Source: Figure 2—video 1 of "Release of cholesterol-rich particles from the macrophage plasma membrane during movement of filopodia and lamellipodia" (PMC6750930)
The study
The authors grow macrophages on coated glass and ask where the roughly 30-nm particles found on the surrounding substrate come from, and whether cell movement has anything to do with them. They combine live-cell imaging with electron microscopy and use drugs that act on the cytoskeleton: latrunculin A (depolymerises actin) and blebbistatin (inhibits myosin II).

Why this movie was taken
It is a vehicle control for the drug movies. Mouse peritoneal macrophages (wild-type C57BL/6, thioglycollate-elicited) were plated on glass-bottom dishes in medium with DMSO alone; the frames are labelled "DMSO Control". Single grey-scale panel, no fluorescent marker described; live imaging in the paper used a 20x objective at 37°C and 5% CO2. Images every 5 min for 18 h according to the caption. No clock or scale bar is visible in the two frames seen, and the file has only about 126 distinct frames, so the time per distinct frame is unsure. The particles themselves were studied by electron microscopy, not in this movie.

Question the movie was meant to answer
How do the shape, edges and position of macrophages behave over time in vehicle alone, as a baseline for the drug-treated cells?

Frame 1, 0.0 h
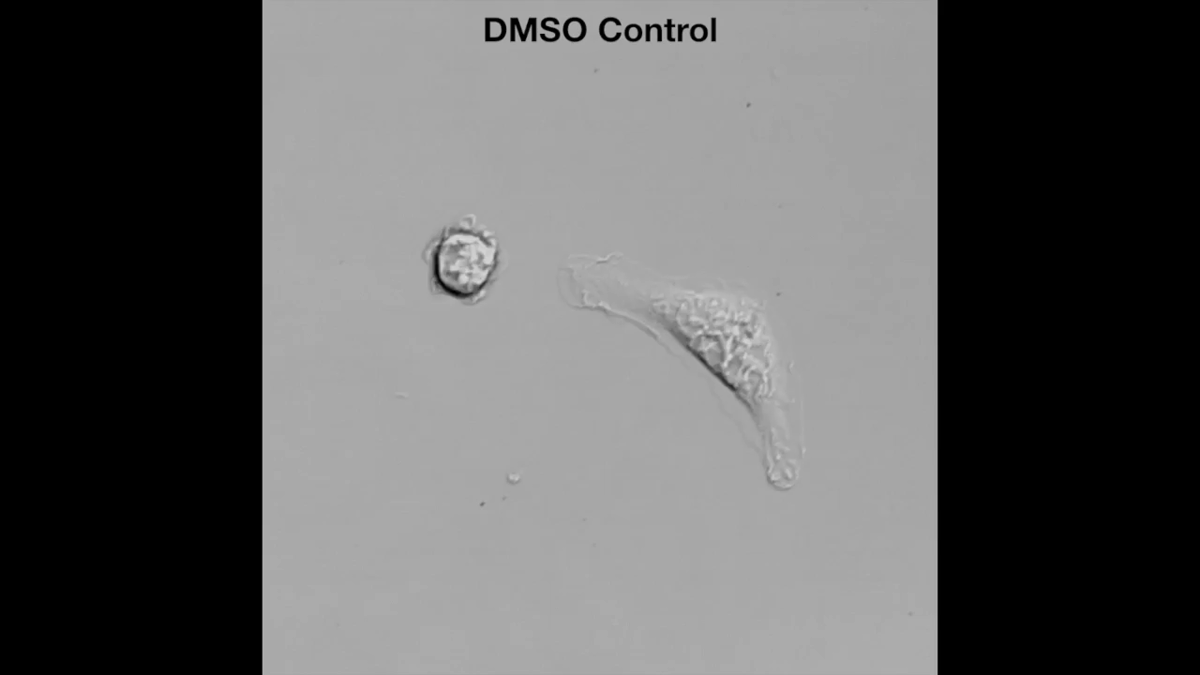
Two mouse peritoneal macrophages sit on glass in vehicle alone with their cytoskeletons undrugged, and they hold the substrate in very different ways. The larger cell is spread and elongated: it extends a broad, thin, almost organelle-free lamella toward its neighbour, with folds along the margin that are probably actin ruffles, while vesicles and other organelles crowd its thick central body, including at least one large outlined compartment near its concave edge, probably a vacuole. Its opposite end narrows to a blunt process that could be a trailing tail or a second protrusion; a single frame cannot give its direction of travel. The smaller cell is rounded and tall, with only a narrow fringe of small folds or blebs, so it is probably weakly spread, though it could be recently attached, retracting or unhealthy.

In macrophages generally, Arp2/3-driven actin polymerisation pushes the lamellipodium forward, integrin adhesions grip the glass, and myosin II contraction helps pull in the sides and release the rear. Latrunculin A would remove the actin and blebbistatin the myosin force, so this movie sets the baseline for both. The study asks whether such movement leaves membrane-derived particles of about 30 nm behind; these are far too small to resolve here, where relief contrast shows only cell edges, thickness and organelles.

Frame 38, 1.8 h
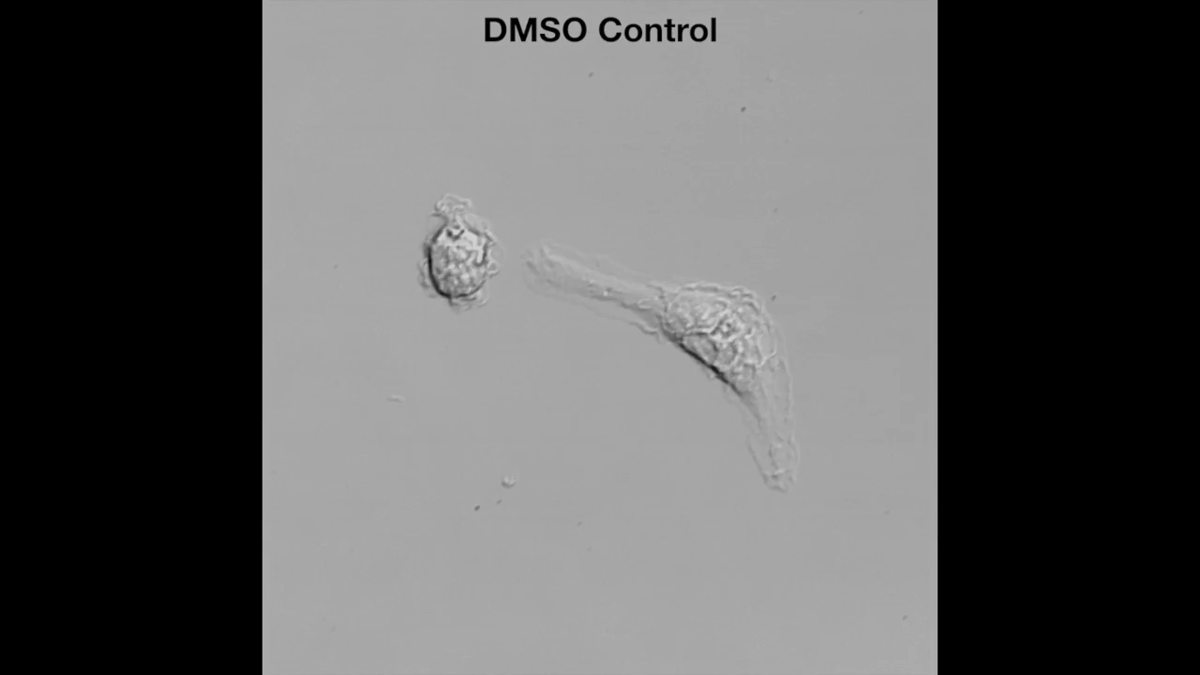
The larger macrophage remodels both ends but barely relocates, so its actin cytoskeleton is protruding and retracting without yet moving the whole cell. Its lamella reaches toward the neighbour in two steps, gaining a little over half the distance by 0.5 to 0.9 h and the rest by 1.6 h, with ruffles forming and vanishing along it, and stops short of visible contact. Between 1.6 and 1.8 h the tip draws back slightly and the raised part narrows abruptly to a thin arm with faint, flat fringes beside it. Probably the sheet has lost its actin push and flattened, because its margins remain visible; sides drawn in by myosin II would fit less well.

The opposite end thins, then spreads again with a fringe, and stays in place. This favours a second protrusion over a retracting tail: two adherent ends may be pulling against each other and pinning the body.

The smaller cell is clearly active, making an unhealthy cell less likely: it lengthens and grows ruffled folds at two opposite poles, probably beginning to spread and polarise.

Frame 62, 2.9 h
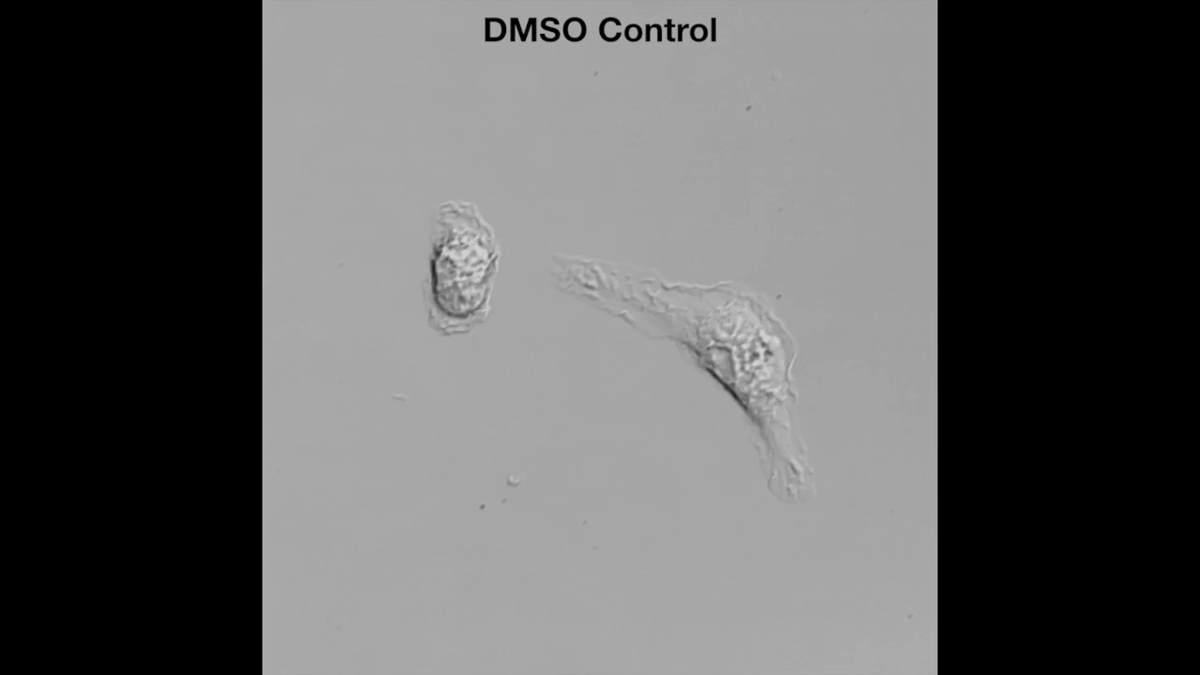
The larger macrophage is starting to shift away from its neighbour, so its two-ended tug-of-war is tipping toward the opposite process. That process broadens into a thin, square-ended sheet and advances by 2.7 h, then narrows by 2.9 h while keeping most of its gain. The organelle-rich body follows, and the arm tip near the neighbour draws back gradually. Probably actin-driven protrusion and fresh adhesion at one end are pulling against weakening grip at the other, with myosin II helping to bring the body along. The arm is no simple tail, though: ruffles reappear along it and it widens from 2.5 h. The flat fringe beside it also persisted, so flattening explains its earlier narrowing better than sides being pulled in.

The smaller macrophage spreads further, with both poles now bearing thin, ruffled sheets. Its initially less ruffled pole extends most, and the body moves modestly toward it, suggesting a weak front-back bias, though the other pole still ruffles.

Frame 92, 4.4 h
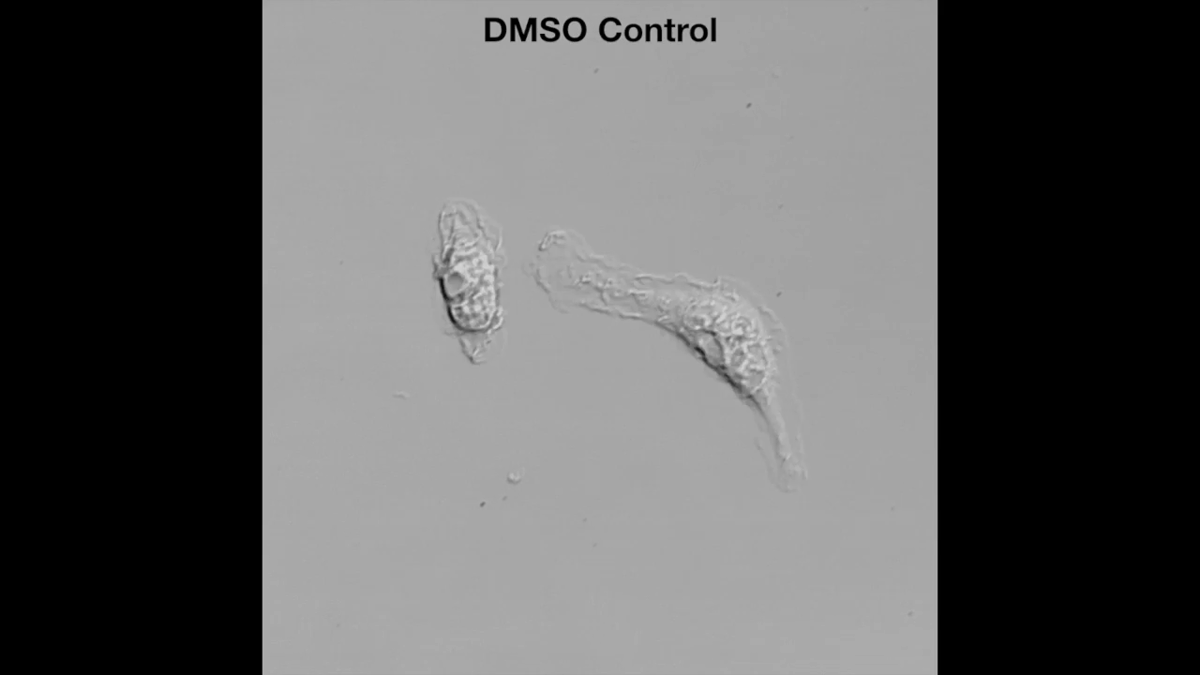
The larger macrophage reverses its bias, so the earlier shift away from its neighbour was one swing of the tug-of-war rather than committed migration. The organelle-rich body swings back first, mostly between 3.1 and 3.5 h, just as the opposite process narrows; the arm meanwhile ruffles with little net gain. Only after about 3.9 h does the arm advance and fan into a broad, thin lamella by 4.4 h, still short of visible contact. Probably weaker pull from the opposite end let tension already borne by the arm's adhesions draw the body back, before renewed actin assembly extended the arm itself. Attraction to the neighbour is possible, but this movie cannot test it. The opposite process re-spreads with ruffles, then narrows again by 4.4 h to a raised strand flanked by a faint fringe. Its tip draws back only slightly, so it has weakened without clearly detaching.

The smaller macrophage elongates further, extending a tapered, ruffled protrusion from one pole mainly after 3.9 h. Its body moves toward that pole while the opposite sheet stays out, so it is stretching between two ends rather than crawling cleanly.

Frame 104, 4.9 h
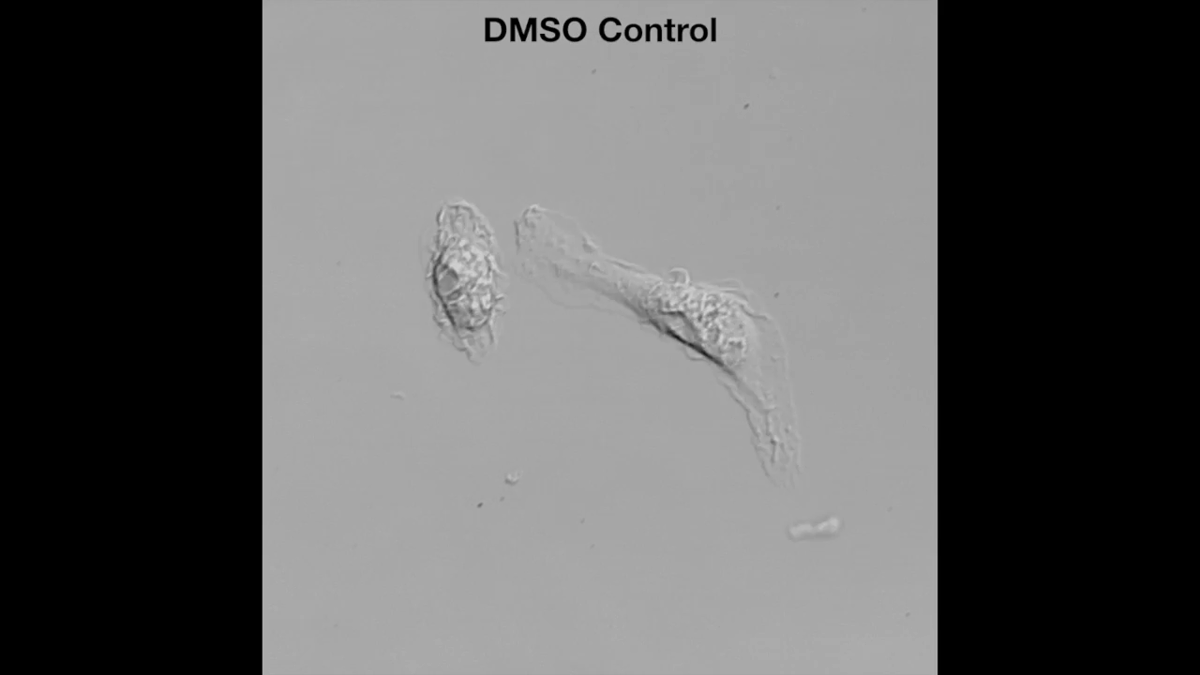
The larger macrophage keeps its bias toward its neighbour, and its body now follows the lamella. The arm's ruffled front creeps forward and roughly halves the gap without visible contact, while the organelle-rich body shifts the same way, mainly after 4.5 h. Probably actin polymerisation and new adhesions hold the front while myosin II helps draw the body up. By 4.9 h one side of the lamella has lost its ruffled rim but remains as a faint, flat sheet, so ruffling can stop locally without the sheet retracting.

The opposite process hardly moves at its tip and re-spreads from a strand into a thin, ruffled sheet. It is still anchored and active, so the cell has not released a rear. A curled fold on the body at 4.9 h is probably a ruffle. The rod-like object that appears beyond this process was not seen leaving the cell and is probably drifting debris.

The smaller macrophage now spreads sideways: a thin fringe widens around its flatter-looking body while both poles hold.

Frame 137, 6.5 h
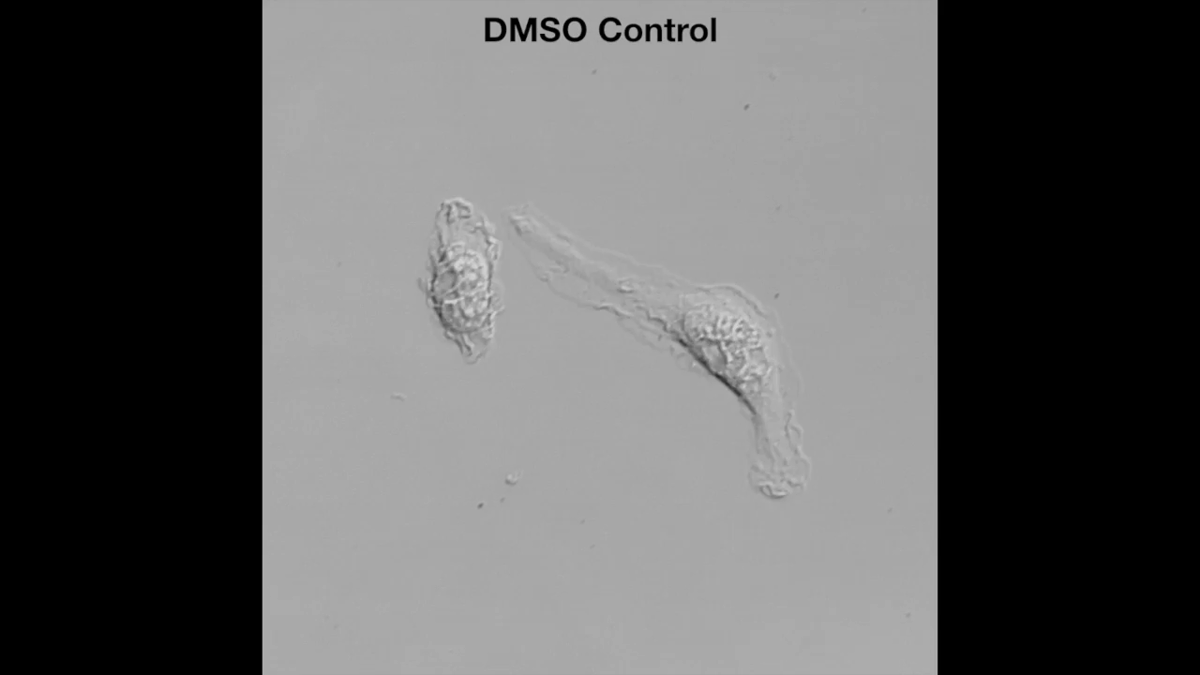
The larger macrophage reaches its neighbour's edge and then swings away again, so the last advance was another turn of the tug-of-war. Its thin lamella spreads forward until about 5.7 h, closing the gap so far that touching cannot be excluded through 6.0 h. By 6.2 h the tip has drawn back slightly and the arm is a raised strand with faint, flat margins, and by 6.5 h it has broadened and ruffled again.

The opposite process advances mainly between 5.7 and 6.2 h, first ending in a broad sheet and then in a ruffled pad on a narrower neck. The organelle-rich body follows it, mostly after 6.0 h. Probably renewed actin protrusion and adhesion there now outpull the arm. Contact inhibition could have triggered the switch, but this cell also reversed earlier without visible contact.

The smaller macrophage keeps reshaping its ruffles but barely moves, so its active edges produce no net migration.

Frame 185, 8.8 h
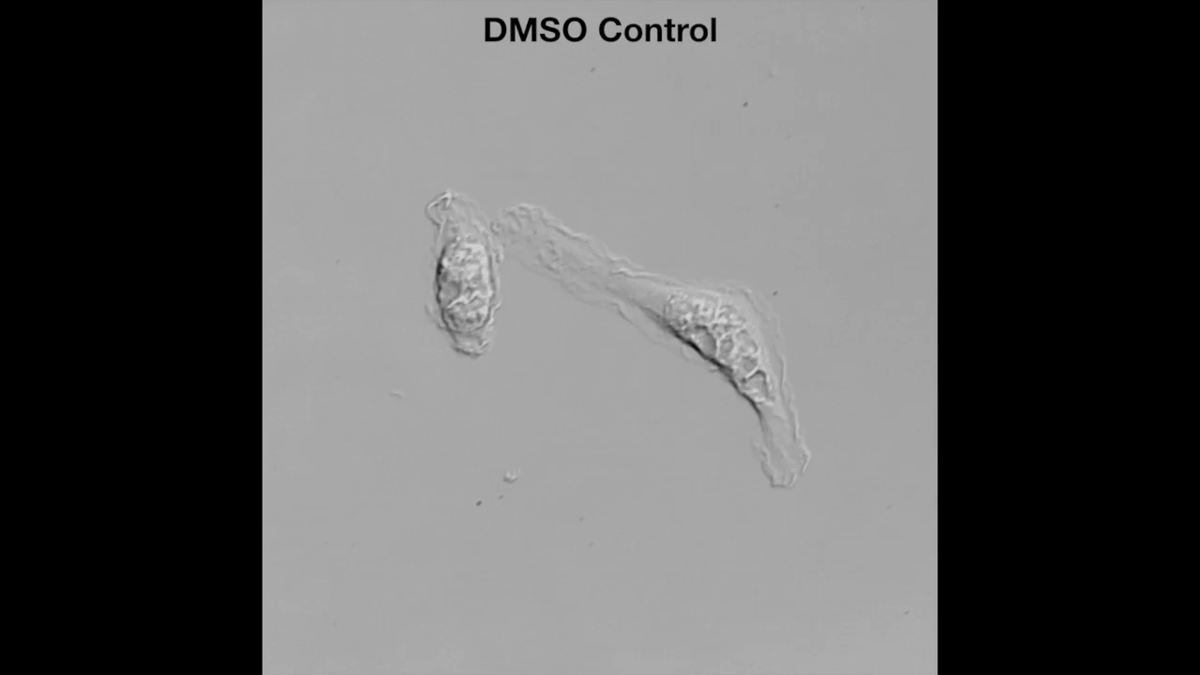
The larger macrophage stays stretched between two adherent ends, and the opposite process does not convert its recent gain into migration. That process narrows and draws back slightly by about 8.0 h, then spreads and ruffles again while the body barely moves.

The arm spreads thin, becomes heavily ruffled by 8.1 h, collapses to a raised strand with faint, flat margins by 8.2 h, and is broad again by 8.7 h. Its repeated recovery suggests a pause in ruffling over a largely retained, adherent sheet, rather than release of the arm. Probably local actin assembly switches off and on while adhesions hold. By 8.8 h the lamella appears to meet its neighbour, though overlap is unresolved.

Large curled folds rise at 8.1 h where the body meets the opposite process, and one image later a large outlined compartment sits there, joining others that the body has carried since the first frame. Colliding ruffles can seal into macropinosomes in other macrophages (PMC8355319), so this may be fluid uptake, but the closure itself falls between images and a lasting surface fold could look similar.

The smaller macrophage keeps ruffling and extends a folded sheet at one pole, with little net movement.

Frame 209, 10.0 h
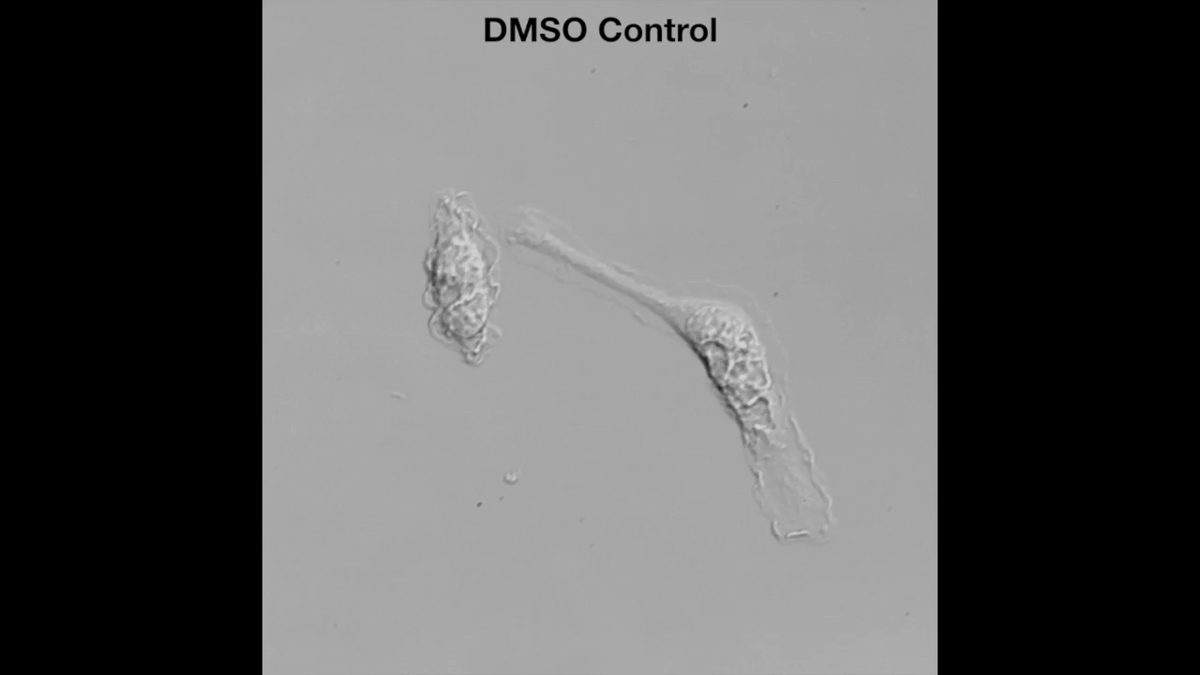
The larger macrophage now favours the end away from its neighbour, with protrusion leading and the body following late. Its opposite process advances steadily from 9.0 h, broadening into a long, thin lamella with a ruffled rim, then slows near 10.0 h. The organelle-rich body follows mainly after 9.6 h, probably once new adhesions at this front can bear the load and myosin II contraction draws the body up.

The arm pushes forward slightly at 9.0 h, appearing to meet its neighbour, then loses ruffles and narrows to a raised strand between 9.4 and 9.7 h. A clear gap reopens as the raised tip draws back, yet faint, flat margins remain, so this rear is still not visibly released. Contact could have favoured the switch, but the opposite end began advancing while the arm was still broad.

The outlined compartments keep their arrangement throughout, including the one that appeared at 8.2 h, and they travel with the body when it moves, favouring vacuoles over transient surface folds.

The smaller macrophage develops curled ruffles around much of its perimeter by 10.0 h without relocating: vigorous but unpolarised protrusion.

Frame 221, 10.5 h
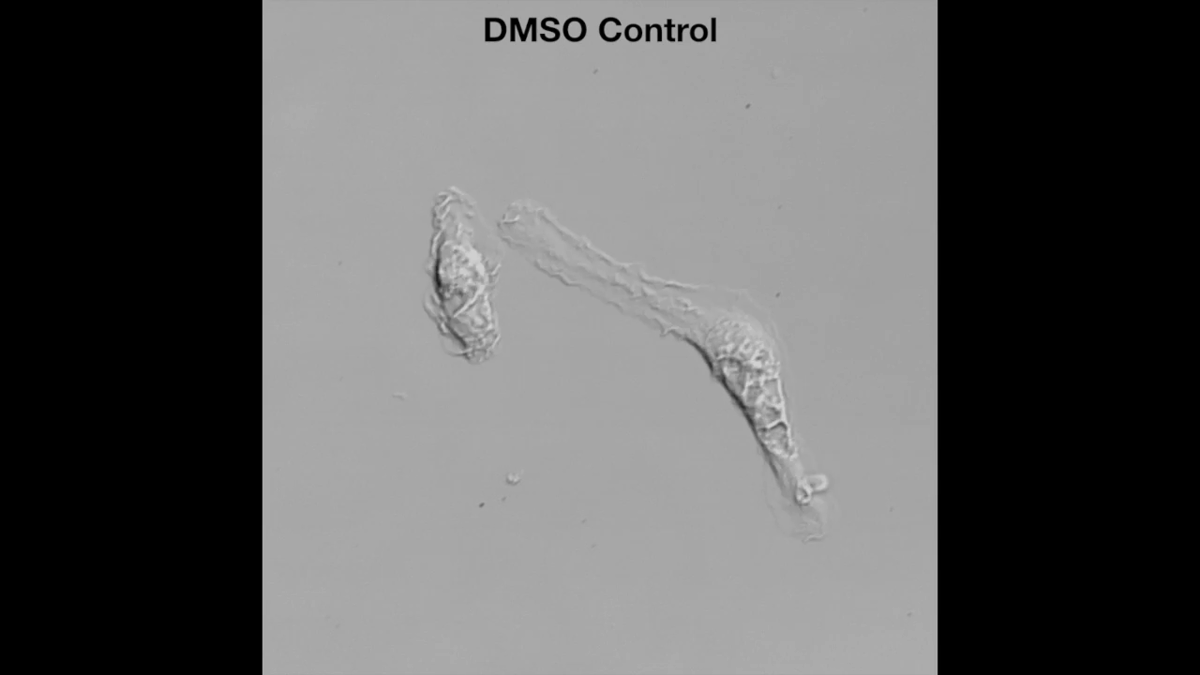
The larger macrophage's body catches up with its opposite end just as that front stalls, while the arm revives. The organelle-rich body moves forward but the front's tip gains nothing; its lamella loses most of its ruffled rim and narrows to a raised neck with faint, flat margins. Probably established adhesions there still bear load, letting myosin II draw the body up after edge actin assembly has slowed.

A large curled fold rises near this front by 10.2 h and travels back toward the advancing body by 10.5 h. It is probably a dorsal ruffle carried by rearward actin flow. It could close into a macropinosome, but no closure is visible. The outlined compartments move with the body in a stable arrangement, further favouring vacuoles.

The arm re-ruffles over its faint margins from 10.1 h and is broad along its length by 10.5 h, supporting a retained sheet. Its raised edge nears the neighbour again, so this end resists release even as the body moves away.

The smaller macrophage loses many of its perimeter ruffles, leaving thin margins, without relocating.

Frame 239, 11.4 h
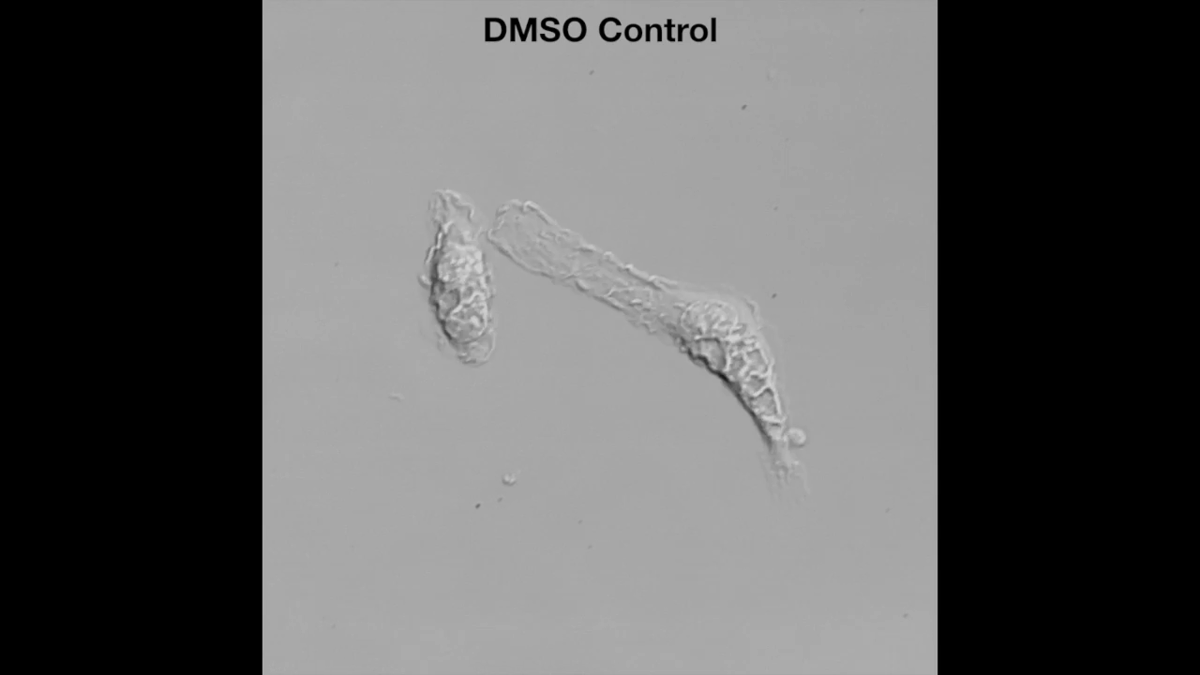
The larger macrophage swings back toward its neighbour, this time by giving up much of what its opposite end had gained. That end's thin sheet shrinks gradually from about 10.8 h, and the tapered body behind it barely moves until after 11.1 h, then shifts fastest between 11.2 and 11.4 h. This late jump suggests that weakened adhesions yielded to tension, probably from myosin II. A faint, streaked sheet remains beyond the body, perhaps with retraction fibres, so release is incomplete.

The arm loses ruffles near its tip around 10.8 h, recovers by 11.1 h and gains only slightly at the neighbour's edge, where contact stays unresolved. It probably serves more as an anchor than a fast-moving front.

The curled structure I called a dorsal ruffle now looks doubtful: it lasts as a rounded knob that moves with the retracting end, so it could be a bleb or attached debris.

The smaller macrophage stays put. An outlined compartment in its flank, beside a bright ridge, has kept its place for several hours while the ruffles around it changed, so it is probably a vacuole rather than a passing fold.

